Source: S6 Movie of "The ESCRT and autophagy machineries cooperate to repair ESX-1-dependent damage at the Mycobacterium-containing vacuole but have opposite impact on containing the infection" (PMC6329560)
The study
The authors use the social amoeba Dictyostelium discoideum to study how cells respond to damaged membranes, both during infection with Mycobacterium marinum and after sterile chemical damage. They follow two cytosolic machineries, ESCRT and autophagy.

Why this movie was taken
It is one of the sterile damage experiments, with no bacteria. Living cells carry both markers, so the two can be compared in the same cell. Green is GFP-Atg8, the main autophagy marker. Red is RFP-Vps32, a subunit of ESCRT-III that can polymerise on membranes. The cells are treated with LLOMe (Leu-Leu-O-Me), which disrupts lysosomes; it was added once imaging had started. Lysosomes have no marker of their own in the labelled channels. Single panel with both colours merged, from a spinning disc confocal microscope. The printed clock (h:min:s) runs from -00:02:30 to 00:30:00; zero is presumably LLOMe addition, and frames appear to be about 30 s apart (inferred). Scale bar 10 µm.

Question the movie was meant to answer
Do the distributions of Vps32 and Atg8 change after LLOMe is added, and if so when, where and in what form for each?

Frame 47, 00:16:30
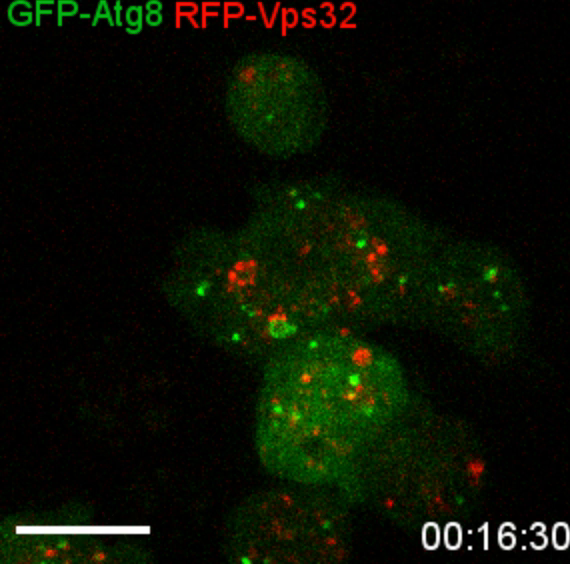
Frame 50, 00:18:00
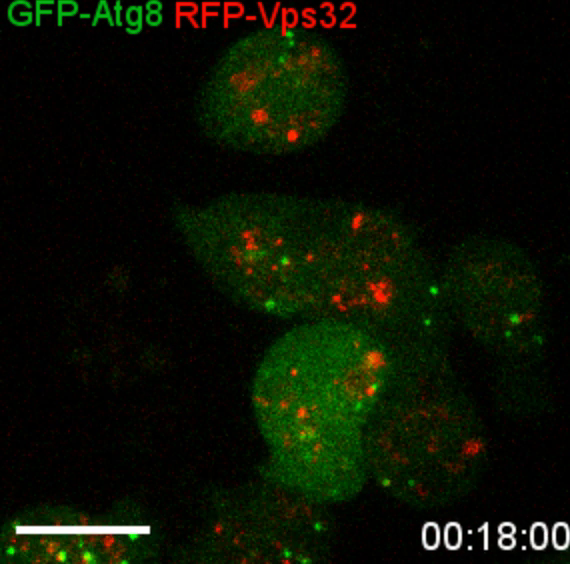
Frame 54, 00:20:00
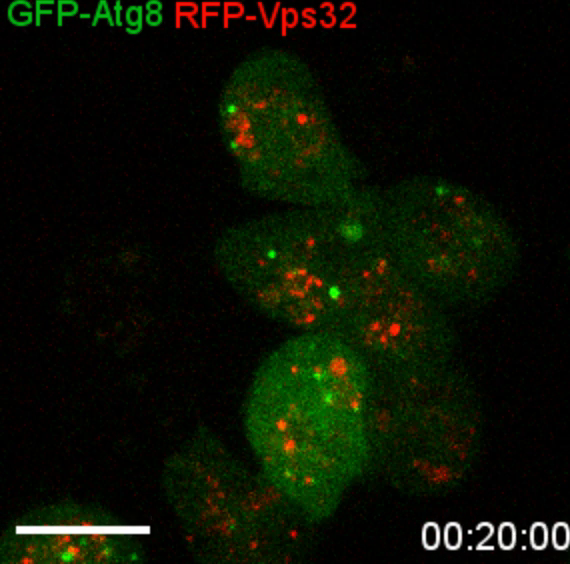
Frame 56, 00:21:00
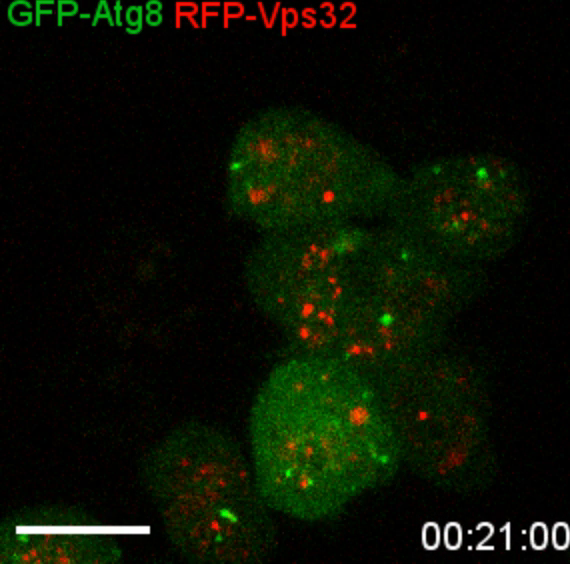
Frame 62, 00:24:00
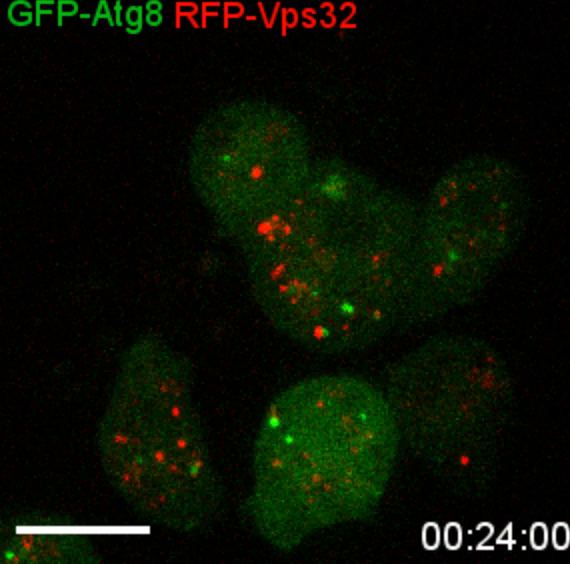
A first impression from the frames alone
A late second form of Atg8: dim, vesicle-sized rings and patches distinct from the small bright dots. Seen: until about 00:16:00 Atg8 is almost all in small bright dots. From 00:16:30, rings or hazy patches 1 to 2 µm wide appear repeatedly (00:18:30, 00:19:30, 00:20:00, 00:22:30 to 00:26:30, 00:27:30), usually dimmer than the dots. Inference: these may be two Atg8 processes, with dots as phagophores or small autophagosomes and dim rings as Atg8 attached directly to a single membrane of a large vacuole. The roughly ten-minute lag between the forms is not explained by the background.

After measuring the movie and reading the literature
Autophagy marker forms late rings around damaged lysosomes
After a drug damages lysosomes in this amoeba, the autophagy marker Atg8 first gathers in small dots and later, in two of about seven cells here, also in vesicle-sized rings and patches, which the authors already showed and which a sister movie places on lysosomes.

The tests that would separate two Atg8 processes, imaging in atg1-null and Atg16-mutant cells, cannot be run on these movies. What follows concerns shape, place and time only.

When lysosomes are punctured, ESCRT proteins help to mend the membrane and Atg8 marks it for autophagy. In this movie small Atg8 dots, about 0.7 µm across, multiply from roughly four minutes after LLOMe and level off by about eight. From 16.5 min larger bodies of 1.0 to 1.7 µm appear, some clearly hollow. A detector for broad objects, tuned after I had seen them, fired in 1 of 38 earlier frames and in 26 of 28 later ones. The first reader's observation is therefore real, but it rests on four to six objects in two of about seven cells. Rings are not consistently dimmer than dots: their peaks are close to a median dot's. Most hold two to six times a median dot's total signal, so a single typical dot spreading out cannot make them; dots that merge or recruit more Atg8 could.

The sister movie S5 supplies the missing lysosome marker. Hollow Atg8 rings there surround dextran-filled lysosomes by eight to nine minutes. Lysosomes with strong green excess went from 1 of 50 before LLOMe to 31% of 55 at 20 min, against 0 of 23 in the GFP-Tsg101 panel, which controls for dextran bleed-through. With digitonin, broad Atg8 objects did not increase. It is likely, though inferred, that the rings in the main movie are damaged lysosomes. S5 also contradicts a general ten-minute gap. In the main movie focus, cell movement and the small sample could each delay the first sighting.

Direct attachment of Atg8 to a single lysosomal membrane is established for human cells given LLOMe. Here the images cannot distinguish it from a phagophore wrapped tightly round a lysosome, so I leave the mechanism open and rate lysophagy at least as likely.

The source paper already reports the main point: a more continuous Atg8 ring minutes after ESCRT foci, and 'diffuse, ring-like' structures in Fig 4. S3A Fig displays these very rings at 17 and 20 min. The Discussion favours lysophagy or membrane patching. Fig 4D pools dots and rings, and Fig 6 tests atg1-null cells for leakage only. A later Dictyostelium study counted Atg8a dots and saw large crescents in a mutant.

Verdict: a correct sighting, already in print. What remains is an untested mechanism that would extend a known mammalian process to another organism.

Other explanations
1. Lysophagy, phagophores closing round a lysosome (about 45%). For: the authors' view for severe damage; the onset is late; some rings carry a bright spot on or beside the rim (frames 47, 64). Against: nothing decisive.
2. One dot spreads into a ring with conserved Atg8 (below 10%). Against: most rings hold 2-6 times a median dot's signal, and no precursor dot is seen at the frame 47 site in frame 46. Not excluded: dots that recruit more Atg8 or merge; the brightest dots reach the total signal of the dimmer rings.
3. Focus: an older ring enters the plane at 16:30 (about 15% as the cause of the late onset). For: the ring appears fully formed within 30 s and cells move and overlap. Against: almost no broad object in the preceding 38 frames.
4. Dextran bleed-through. Irrelevant to the main movie as described; in S5 some is real at the weak threshold (Tsg101 control up to 0.26 over 25 levels, dextran outside segmented cells up to 0.37 in the Atg8 panel), but not at the strong one.
5. Macropinosome or contractile vacuole membrane. Untested in the main movie; less likely given S5.

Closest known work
Nearest: PMC6329560 (source; passages and figures opened), which shows the same rings in this movie and on lysosomes in S5. Left over: the separate size, signal and timing of dots and rings, which is measurement rather than a new finding, and an untested mechanism.
PMC10561555 (opened, passages): in human MCF10A cells LLOMe relocalises LC3A to LAMP1-positive lysosomes in under 12 min, independently of ATG13, and it describes temporally and mechanistically distinct ATG8 responses. Same idea, tested genetically, in another organism.
PMC10181826 (opened, passages): Dictyostelium with LLOMe; GFP-Atg8a dots counted, large crescents in trafE-knockout cells; no single-membrane test in the passages read.
PMC13144738 (opened, passages): human macrophages with LLOMe; ATG8/LC3 compartments both single-membrane and multilayered.
Abstract only: PMC12865045 (ATG16L1 and TECPR1), PMC7290328 (Dictyostelium ATG12~5/16).

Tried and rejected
Against my reading or weak:
- The lag in this movie (16.5 min) does not agree with S5 (8-9 min), so I reject a general ten-minute lag.
- The weak green-excess threshold in S5 is partly bleed; I rely on the strong one.
- Broad objects in S4 are not zero (10-20 per frame). At S4/S5 resolution that detector cannot separate dots from rings and only the lack of a rise is informative.
- Many S5 cells have no clear rings at 10 or 16 min, including several of the brightest ones (a check picture).
- First detector printed nothing; the next two mixed bright dots with rings and were not used to count rings.
- Single-dot redistribution rejected on total signal.
Not opened: S1-S3, S7 and S8, which by caption have no Atg8 marker.

